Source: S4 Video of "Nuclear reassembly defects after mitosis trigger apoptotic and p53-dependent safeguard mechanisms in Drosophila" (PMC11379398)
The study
The authors use cultured Drosophila cells and developing wing discs to study how nuclei are rebuilt after mitosis, and how cells and tissues respond when this is disturbed. One protein they test is Ankle2, known in other animals as a co-factor of the phosphatase PP2A.

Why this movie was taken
It is the Ankle2-depleted member of a pair; the other movie shows a cell given control RNAi. A Drosophila D-Mel (d.mel-2) cell in culture, treated with double-stranded RNA against Ankle2, is filmed live through mitosis by spinning-disk confocal microscopy. Lamin-GFP (green) reports Lamin, a protein of the nuclear lamina; H2A-RFP (magenta) is a histone and reports chromatin. Single panel. The printed clock reads h:min:s, with time zero set at anaphase onset; it runs from -1:27:00 to 1:48:00, about 3 min per frame (66 frames). Scale bar 5 µm. The paper does not say whether each frame is a single plane or a projection.

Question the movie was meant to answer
In a cell depleted of Ankle2, where is Lamin before, during and after mitosis, how much of it is at the chromatin over time, and what do the chromatin masses look like?

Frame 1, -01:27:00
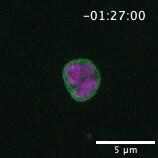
This cell is in interphase, 87 minutes before anaphase, with its chromatin enclosed in an assembled nuclear lamina. Lamin-GFP forms a closed rim around a single, slightly irregular nucleus about 3-4 µm across, with little signal in the cytoplasm, so most of the detectable Lamin is in the nucleus. At one edge the lamina seems to bend inward, probably a shallow fold. H2A-RFP fills the interior unevenly: the chromatin forms broad dense regions around a weaker zone, which could be the nucleolus, and no separate condensed chromosomes are visible. Given the timing, the cell is probably in G2, though neither marker proves it.

The lamina is a filament meshwork that lines the inner nuclear membrane, supports the nucleus and anchors chromatin. In other work, mitotic kinases such as Cdk1 phosphorylate lamins and disperse the meshwork. After anaphase, phosphatases including PP2A reverse mitotic phosphorylations, also on the chromatin-binding protein BAF, so that membranes and lamins can reassemble around each daughter chromatin mass.

Ankle2 is known as a PP2A co-factor in other animals, so its depletion tests whether that rebuilding depends on it. The intact rim shows that this cell can still maintain a lamina before division; whether it can rebuild one is still to be seen.

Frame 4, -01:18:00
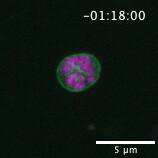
The nucleus stays in interphase with its lamina closed, but its surface is folding and shifting within minutes. At -01:21 one side was deeply indented, giving a kidney shape, with Lamin continuous along the cleft and chromatin bent around it. By -01:18 the outline is nearly oval, and Lamin now also runs as a curved band through the interior, between chromatin lobes. The simplest reading is that the invagination persists but is seen from another angle or at another level as the nucleus turns, although one fold relaxing while another forms is also possible.

Because Lamin lines the cleft, this is a fold rather than a rupture, and some of the weak H2A zone I suggested might be nucleolus may instead be such a fold. Microtubules or the centrosome probably push on the envelope, but neither is labelled. The deformation can't be attributed to Ankle2 loss without the control. Chromatin remains uncondensed and Lamin is not dispersing, so mitotic disassembly has not begun.

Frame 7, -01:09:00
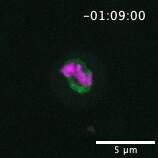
The cell is entering mitosis: its chromatin condenses and its lamina begins to come apart, which fits the earlier guess of G2. By -01:15 the nucleus had shrunk from about 3.7 to 3 µm and H2A had gathered into thick masses, probably through condensin-driven compaction. Lamin still outlined the nucleus but also collected in the chromatin-free part, either as subunits released into the nucleoplasm or as collapsed folds of the envelope.

By -01:09 the chromatin forms a bent bar. One end projects past the Lamin outline, which is now patchy, with a brighter patch beside the bar and a faint haze in the surrounding cytoplasm. The haze suggests that some Lamin has escaped, probably through openings in the envelope after mitotic phosphorylation, so this is likely prometaphase.

Lamin persisting here need not reflect Ankle2 loss: the paired control cell also passes through a stage of clumped Lamin remnants, and in other Drosophila cells such as neuroblasts mitosis is semi-closed and a lamina lingers [PMC8491657]. Anaphase is still 69 minutes away, but the control takes longer, nearly two hours from lamina break-up to anaphase, so a long mitosis is not a sign of Ankle2 loss here.

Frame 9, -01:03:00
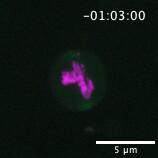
The cell has now taken its lamina apart and is in prometaphase. At -01:06 only fragments of the rim remained: a faint thin arc beside the chromatin and diffuse patches toward opposite ends of the cell. By -01:03 the arc is gone, and Lamin forms a dim haze throughout the rounded cell, with weak patches near the cortex beyond both ends of the chromatin. This quick dispersal fits mitotic kinases releasing lamin filaments into soluble subunits, which look fainter partly because they fill a larger volume. The patches may be Lamin still attached to membrane remnants pushed outward; whether they mark spindle poles is uncertain.

The chromosomes are more compact and beginning to resolve. H2A shows blunt projections and a hairpin-like pair of arms, but no metaphase plate, so spindle microtubules probably have not yet aligned them.

No Lamin is detectable on the chromatin, so Ankle2 depletion has not prevented disassembly. That is expected if its PP2A role lies mainly in reversing mitotic phosphorylation later.

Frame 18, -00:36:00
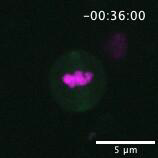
The spindle has gathered the chromosomes into a metaphase-like plate, so the cell has moved from prometaphase to near-complete alignment. Most of the change came early: by -00:57 the outlying hairpin arms had been drawn into one cluster, and by about -00:45 that cluster had flattened into a band, now about 2.6 µm long. Since then it has mainly tilted back and forth, as expected if kinetochore microtubules are pulling from both sides. Its edge is still knobbly, so some arms or chromosomes may not be fully aligned.

Lamin stays dispersed through the cytoplasm, with none detectable on chromatin. The weak Lamin patches now lie on opposite sides of the plate, along the expected spindle axis. This strengthens the idea that they are polar membrane remnants. They have dimmed a little but still stand out from the haze, whereas the mitotic haze of the paired control cell shows no such polar patches.

Anaphase is still 36 minutes off. The spindle checkpoint may be holding the cell until every kinetochore is properly attached. The control cell waits even longer, so this wait can't be put down to Ankle2 loss.

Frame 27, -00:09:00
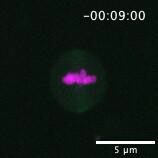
The cell stays in metaphase for these 27 minutes, with the spindle holding its chromosomes at mid-cell while slowly tidying the plate. The plate tilts gently until about -00:18, then by -00:15 settles across the axis marked by the weak Lamin patches. It has also become flatter and slightly longer, from about 2.6 to 2.9 µm, as expected if balanced kinetochore pulling draws chromosomes closer to the equator, though rotation of the plate could contribute.

A small H2A knob projects toward one pole at -00:18, is much less distinct at -00:15, and stands out again now. It is probably a chromosome arm moving in and out of the plate, but a chromosome still oscillating on its kinetochore fibre is possible.

Lamin remains a cytoplasmic haze, slightly stronger toward the two poles and undetectable on chromatin. Cdk1 activity is probably still high, keeping lamins soluble, so Ankle2's expected role in reassembly has not yet been tested.

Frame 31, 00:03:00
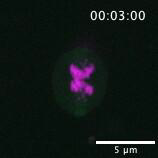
The cell has entered anaphase: the spindle is pulling two sets of chromosomes apart. The projecting H2A knob had mostly merged into the plate by -00:06, which fits an arm or chromosome completing its alignment. The plate was still single at 00:00, so the visible split took under 3 minutes. Checkpoint release presumably let APC/C trigger securin and cyclin B destruction, freeing separase to cut cohesin.

The two masses, now about 1.5 µm apart centre to centre, still touch near the equator. Each is V-shaped and open toward its pole, with its outer parts ahead of its centre. The contact is probably trailing arms, though a chromatin bridge is possible. Faint specks on the poleward sides seem to carry both H2A and Lamin signal, so they may be leading small chromosomes associated with polar membrane. The cell has lengthened slightly along the spindle axis.

Lamin remains a haze, still a little stronger near both poles, and forms no rim on chromatin. The paired control also has no rim at this time, so this early absence doesn't show a rebuilding defect; Cdk1 activity has probably only begun to fall.

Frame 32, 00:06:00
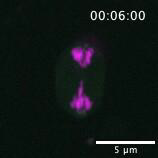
The spindle has pulled the two chromosome sets well apart, so the cell is now in mid-to-late anaphase. Their main bodies moved from about 1.5 to 4 µm apart in 3 minutes and now lie near opposite ends of the cell. Kinetochore fibres shortening and the spindle elongating probably both contribute, but microtubules are unlabelled.

Most of the earlier contact has resolved. One set trails a thin H2A strand about 1.4 µm long toward the equator, while the other tapers to a short blunt tip, with a gap of about 1 µm between them. This favours a lagging chromosome arm stretched behind its kinetochore over a persistent bridge, though a thread too thin to detect, or a recently broken one, can't be excluded.

The cell is narrower, with no clear cleavage furrow yet. Lamin remains a very faint haze, with only weak signal poleward of the chromatin and no rim. It is still early to call that a rebuilding defect.

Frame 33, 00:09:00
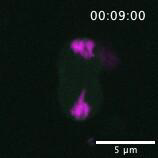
The cell is in late anaphase, and segregation is slowing as the chromosome sets near the ends of the cell. They moved from about 4 to 5.3 µm apart, roughly half the previous interval's gain. Most of this is probably spindle elongation (anaphase B), though the spindle is unlabelled.

The trailing H2A strand has moved poleward with its own set and shortened from about 1.4 to 1 µm, while the chromatin-free gap widened from about 1 to 2.6 µm. That strengthens the lagging-arm reading and makes an intact bridge less likely. Both sets look more compact, as their arms draw together.

The cell has narrowed and shows a shallow waist between the sets, about 3.6 µm across against 4.1 µm on either side, probably the first ingression of a cleavage furrow. A faint, diffuse H2A patch beside one set seems to lie outside the cell, so it is probably an out-of-focus neighbour, not a lost chromosome.

Lamin remains a cytoplasmic haze, with no rim and the polar patches now hardly detectable. Any Ankle2-dependent recruitment should be tested from here on. In the paired control only a trace of Lamin outlines the chromatin at 9 minutes, so its absence here is not yet a clear difference.

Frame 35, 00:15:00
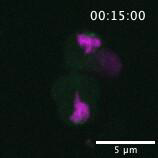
The cell is in cytokinesis: the furrow between the two chromosome sets deepens, so this is telophase. The Lamin haze, which fills the cytoplasm, shows the waist narrowing to about 2.9 µm at 00:12 and 1.9 µm at 00:15, less than half the width of each daughter. An actomyosin ring, probably positioned by RhoA activation at the spindle midzone, would produce this constriction; neither is labelled. The sets moved only from about 5.3 to 6 µm apart, so segregation is nearly finished.

Lamin shows its first hint of return: faint signal along the poleward edge of one chromatin mass from 00:12, and less clearly on the other. This could be early recruitment or polar membrane remnants touching chromatin. Neither mass has a closed rim, and most detectable Lamin stays cytoplasmic. Here the cell departs from the paired control, where Lamin already surrounds each smooth oval mass on all sides by 12–15 minutes.

The chromatin is still compact and irregular. One set keeps its roughly 1 µm tail; the other has a blunt projection toward the midzone. The neighbouring H2A patch now looks like a smooth oval, supporting another cell's nucleus moving toward focus.

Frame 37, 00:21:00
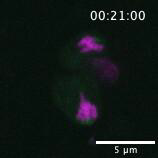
The daughter cells are starting to gather Lamin at their chromatin, but only on one side. The weak poleward signal seen at 00:15 persists at 00:18, and by 00:21 it is a small cap, about twice as strong, on one mass and a patch along the outer side of the other. Its persistence favours real accumulation over flicker, though whether this is Lamin polymerising on chromatin or held in polar membrane remnants is unresolved. The sides facing the midzone show no Lamin, and most still appears as cytoplasmic haze on both sides of the furrow.

The chromatin stays compact and angular: one set keeps its tail, while the other has lost its blunt midzone projection and become a lobed bar. The sets have moved slightly closer, from about 6 to 5.6 µm, so spindle elongation has ended.

In the paired control, by 21 minutes Lamin encloses both masses, the haze has fallen by almost half and the chromatin is already swelling. Recruitment here is therefore abnormal in both timing and place, as expected if BAF stays phosphorylated without Ankle2-PP2A and can't spread membrane and Lamin over the chromatin. The neighbouring nucleus is fluctuating in focus, rather than steadily moving into it.

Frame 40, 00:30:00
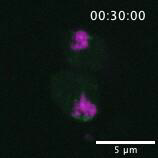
Thirty minutes after anaphase onset, one daughter is adding Lamin but only to its existing cap, so neither has built a closed lamina. On the chromatin mass with the tail, the poleward cap has grown since 00:21, with about two-thirds more Lamin signal, and is somewhat broader, yet it has not reached the midzone side. On the other, there is no net gain and only a small spot is left at the edge. Most visible Lamin is still cytoplasmic haze, in two rounded bodies with a dark gap between them, so the furrow has ingressed deeply, though abscission can't be judged.

The tailed mass has broadened at its base from about 1.7 to 2.1 µm, with weaker H2A gaps, perhaps early, uneven decondensation. Its partner has changed from a lobed bar to a blunt block, through compaction or rotation. Neither has become a smooth, enlarged nucleus, whereas in the paired control Lamin encloses both nuclei by now.

Continued growth of the cap means Lamin can still be gathered; what fails is its spread. Persistent BAF phosphorylation could explain this: BAF links chromatin surfaces and recruits envelope proteins, and in other experiments on this cell line it is hyperphosphorylated after Ankle2 loss [PMC11835388]. Neither is shown here.

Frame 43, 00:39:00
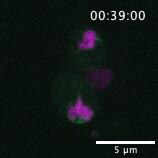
Nuclear rebuilding now stalls: at 39 minutes neither daughter has closed a lamina around its chromatin. In the daughter with the tailed mass, the Lamin cap has nearly stopped growing and sits in a notch between two chromatin lobes on the poleward side, without spreading around them. In the other, the Lamin spot brightens and becomes a short hook, with its base at the chromatin edge and its tip bending into the cytoplasm. That favours Lamin held on a membrane remnant or aggregate near the old pole, at least there, over a lamina growing across chromatin. The rest is still cytoplasmic haze.

The chromatin is still compact and angular. The tailed mass is about 2.2 µm across its base, essentially unchanged, and its partner has become a narrower, bent block, probably by rotating. The early decondensation I suggested at 30 minutes has therefore not progressed. Unremoved mitotic phosphorylation on BAF could explain the failed enclosure, but is not measured here.

The faint, smooth H2A body appearing beside the furrow is probably the neighbour's nucleus re-entering focus, since neither daughter mass loses a comparable piece.

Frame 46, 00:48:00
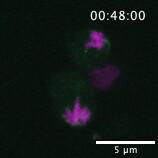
One daughter is now assembling or gathering Lamin into a strand that leaves the chromatin instead of enclosing it. Next to the blunt mass, the edge spot grew into a short arc by 00:45 and a curved strand nearly 1 µm long by 00:48, touching the chromatin at one end and bending into the cytoplasm. This shape favours Lamin on a membrane sheet over the compact aggregate I also considered at 39 minutes, though a strand turning into focus is possible. If BAF stays phosphorylated without Ankle2-PP2A, membranes carrying Lamin might bind chromatin poorly and assemble elsewhere; membranes and BAF are unlabelled.

In the other daughter, the poleward Lamin cap has weakened and the notch looks filled, leaving faint traces along the chromatin edge. Rotation could hide it, but Lamin is certainly not spreading into a rim.

Both chromatin masses remain compact and angular, one still with its tail, so neither shows the rounding or expansion of a rebuilt nucleus.

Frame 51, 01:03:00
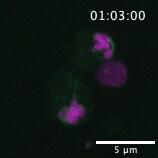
The daughter with the Lamin strand now has a partial, one-sided lamina lying along its chromatin. The strand thickened into a clear arc by 00:51–00:54, with a dark gap separating its middle from the H2A mass. From 00:54 a faint chromatin lobe appeared inside the curve, brightening by 01:00, and it now follows the arc, which is about 1.4 µm long. This weakens my 00:48 reading that Lamin was assembling away from chromatin: the arc may have been lining a lobe outside the focal plane, or chromatin may have moved onto a Lamin-bearing membrane. Either way, the side facing the other daughter remains without a rim.

The sister has lost its poleward cap but gains a patchy Lamin edge along one outer flank, which strengthens from 00:57 to 01:03 without reaching the other sides. Its chromatin stays compact and angular, with a tail that is now fainter and perhaps shorter.

So Lamin can assemble beside chromatin in both daughters but does not spread around it, possibly because BAF remains phosphorylated and binds chromatin poorly. The neighbour's nucleus, more sharply focused from 00:57, is smooth and round by contrast, though it shows no clear Lamin rim.

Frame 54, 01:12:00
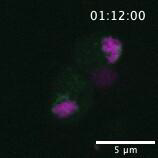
Seventy-two minutes after anaphase onset, both daughters still hold Lamin on only part of their chromatin, and neither has closed a lamina. In the daughter that carried the tail, the tail shortens to a stub by 01:06 and is hardly visible by 01:09, leaving a compact oval about 2.2 by 1.5 µm. The lagging arm has probably been drawn in, or rotation has hidden it. Lamin traces fade from the outer edge, and a small, loose tuft appears on the side facing the sister, faintly at 01:09 and clearly now. Rotation carrying the old patch around could explain both changes, although new assembly on a nearby membrane is possible. The tuft sits partly off the chromatin, as expected if chromatin and Lamin-bearing membranes are poorly linked.

In the sister, the chromatin forms a cleft, comma-shaped mass. Its Lamin arc persists through 01:06, then weakens and now overlaps the outer chromatin edge, so it is not extending around it. Failed BAF dephosphorylation remains a candidate cause, unmeasured here.

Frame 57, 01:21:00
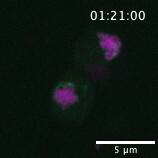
The daughters still have only one-sided laminae, although one is organising its Lamin more clearly. Beside the formerly tailed mass, the loose tuft has become a thin cap about 1.5 µm wide, arching over the sister-facing side with a narrow dark gap beneath part of it. That shape fits Lamin on a membrane sheet only partly attached to chromatin, as might happen if BAF stays phosphorylated, though neither membrane nor BAF is labelled.

This chromatin has moved about 1 µm toward the sister and become rounder, roughly 2 by 1.8 µm, without clearly enlarging, so turning is as likely as decondensation. A faint H2A point now projects opposite the cap. If it is the old tail, it strengthens the idea that the mass rotated, carrying its Lamin patch around.

In the sister, Lamin briefly outlines the outer edge more clearly at 01:15–01:18, then is patchy again over the lower lobe. Its chromatin stays angular, with a new pointed corner. Cytoplasmic Lamin haze persists in both daughters.

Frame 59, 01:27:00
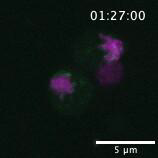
The daughters still lack closed laminae at 87 minutes, and one chromatin mass is becoming more ragged instead of rounding into a nucleus. In the sister with the comma-shaped mass, two pointed H2A projections now extend into the cytoplasm above a lower lobe, giving a claw shape. They sharpen progressively from 01:24, so chromosome arms may be splaying, perhaps pushed by microtubules, although rotation could expose the existing cleft. In other cells, BAF crosslinks chromosome surfaces into a single mass, so impaired BAF binding is a plausible but unmeasured cause. Lamin shifts from this mass's outer edge to patches over the lower lobe, without enclosing the projections.

In the other daughter, the cap is clearly separated from chromatin at 01:24, then shrinks mainly to a short patch at one corner. The opposite H2A point is now a stub about 0.5 µm long that appears to carry some Lamin too, so Lamin may bind there, or the old tail may merely lie beside a membrane remnant. The body remains compact after moving nearly 1 µm. The neighbour's smooth nucleus is again coming into focus.

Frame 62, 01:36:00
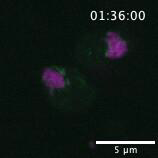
Ninety-six minutes after anaphase onset, neither daughter has closed a lamina, and some Lamin now sits visibly apart from the main chromatin. In the formerly tailed daughter, the main mass shifts almost 1 µm toward the cell edge. A Lamin tuft stays at its sister-facing corner, while a small fleck, indistinct at 01:27 and clear from 01:33, now lies across a narrow gap. Fleck and stub both seem to carry faint H2A with Lamin, so each may be a chromosome piece or arm bound to a Lamin-bearing membrane. Such separation fits weak cohesion of the chromatin, perhaps from BAF that remains phosphorylated, though this is unmeasured.

In the sister, the claw's projections shorten by 01:30 and merge into a compact, notched wedge, so the splaying I suggested at 01:27 was temporary or simply a rotated view. Its Lamin falls to edge traces at 01:30–01:33, then brightens at the inward-facing corner of the wedge by 01:36, so local recruitment resumes on a new side or rotation has brought an old patch round. A faint cytoplasmic streak also sharpens into a speck, perhaps Lamin on membrane away from chromatin. Neither mass shows the rounded expansion of a rebuilt nucleus.

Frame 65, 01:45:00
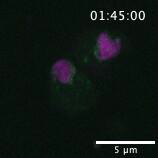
One daughter now has a smoother chromatin mass with Lamin held closer against it, yet neither daughter has a complete nuclear rim. In the formerly tailed daughter, the tuft spreads by 01:39 into a thin arc along the sister-facing side, which lies close to the chromatin at 01:42 and 01:45. Faint traces may reach other edges. The mass becomes a rounded oval, about 2.1 by 1.9 µm, possibly through limited decondensation, although rotation could expose a broader face.

The stub and fleck are no longer distinct by 01:42. They may have rejoined the mass or left view, so I put too much weight on them at 01:36 as evidence of weak chromatin cohesion.

In the sister, the chromatin remains angular and opens into two lobes. A short Lamin arc strengthens beside its inward-facing edge, with another small patch at a lobe tip by 01:45. Local recruitment therefore still occurs, but enclosure fails, as could happen if BAF remains phosphorylated and links membrane to chromatin poorly.

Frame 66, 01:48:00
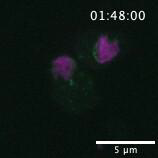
The movie ends with both daughters still lacking a closed lamina 108 minutes after anaphase onset. In the formerly tailed daughter, the smooth oval of 01:45 is now notched and dimmer on its lower side, so that rounding was probably a transient view rather than the start of decondensation. Its sister-facing Lamin arc has faded to a diffuse trace, while a streak about 0.5 µm long leaves the lower corner and points into the cytoplasm, probably Lamin on membrane that barely touches chromatin.

The sister's chromatin stays two-lobed and angular. Its inward-facing Lamin arc has lengthened to about 1.5 µm, partly separated from the H2A edge, but does not enter the cleft or round the far side.

So in this Ankle2-depleted cell Lamin disassembles and is later recruited locally, but does not enclose chromatin, and part of it is still cytoplasmic. The paired control cell encloses both masses within about 15 minutes, and by 45 minutes its nuclei are smooth, enlarged and nearly free of Lamin haze, so this is a failure to rebuild rather than a short delay. Persistent BAF phosphorylation could explain it: other work found BAF hyperphosphorylated in this cell line after Ankle2 depletion [PMC11835388]. Phosphorylation is not shown here.

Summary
The lamina is a Lamin meshwork that lines the nuclear envelope. Cells take it apart to divide and rebuild it around each daughter's chromatin. Here it enclosed a folded interphase nucleus until about -01:18, then broke up as chromosomes condensed (-01:15 to -01:03), leaving a cytoplasmic haze. The spindle formed a plate by about -00:45, the chromosome sets separated after 00:00, and a furrow visible from 00:09 was deep by 00:15. Disassembly and segregation therefore worked, apart from one probable lagging arm.

Rebuilding failed. From about 00:12–00:21 the chromatin gained poleward Lamin patches. One cap grew until about 00:39 and then faded, and shifting arcs, tufts and streaks followed, but no closed rim formed by 01:48. The chromatin stayed mostly compact and angular, without lasting expansion. The paired control cell had Lamin on all sides of smooth oval masses by 00:12–00:15 and enlarged nuclei by 00:45.

In other work on this cell line, Ankle2 acts as a PP2A subunit and its loss leaves BAF hyperphosphorylated [PMC11835388]. BAF that can't bind chromatin probably explains the failure to spread Lamin here, but BAF, membranes and phosphorylation are not visible in this movie. In the study's companion movies, GFP-BAF encloses control chromatin by about 5 minutes after anaphase onset but forms no such bright, closed rims after Ankle2 RNAi. Lamin itself is mainly dephosphorylated through PP1 [PMC9576876], which may be why local Lamin assembly continues.

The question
The movie answers this clearly for location, partly for amount and chromatin shape. Before mitosis Lamin surrounds the chromatin (-01:27). During metaphase it is dispersed, with none detectable on chromatin (-00:09). Afterwards only one-sided patches return (00:21, 01:12), and at 01:48 one mass has a partial arc about 1.5 µm long while the other has mainly a streak leaving its edge. The brightest patches come close to the typical brightness of the interphase rim, but they cover only part of the chromatin and fluctuate, while haze persists in the cytoplasm. Bleaching is unlikely to hide a rim, since the metaphase haze kept its brightness for an hour; focus and rotation could still hide part of one. Each chromatin mass remains compact, notched or lobed, about 2 µm² in section, while control nuclei grow from about 2.5 to over 4 µm². One control and one depleted cell can't establish how often this happens; more cells and rescue are needed.

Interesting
1. Lamin forms specks and streaks away from chromatin late on (01:36, 01:48). They could be Lamin on misplaced membranes, or aggregates. I am fairly sure they exist, unsure what they are. An ER or inner-membrane marker, or correlative electron microscopy, would distinguish these.

2. The formerly tailed chromatin moves across its daughter cell after 01:12, bringing the two masses from about 6.4 to 3.8 µm apart. Microtubules or centrosomes could be moving it, or the daughters could be shifting. The movement is clear, the cause a guess. Labelling tubulin, centrosomes and plasma membrane, then depolymerising microtubules at this stage, would test it.

3. Weak Lamin patches sit at both spindle poles from prometaphase into anaphase (-01:03 to 00:03), and Lamin first returns on the poleward sides. The control haze has no such patches. Polar membrane remnants may seed the later caps, or this may just be variation between cells; my confidence is low. Filming more cells of both kinds with a membrane marker would test it. The long mitosis, about 65 minutes from Lamin dispersal to anaphase, is not a sign of Ankle2 loss here, since the control took nearly two hours.

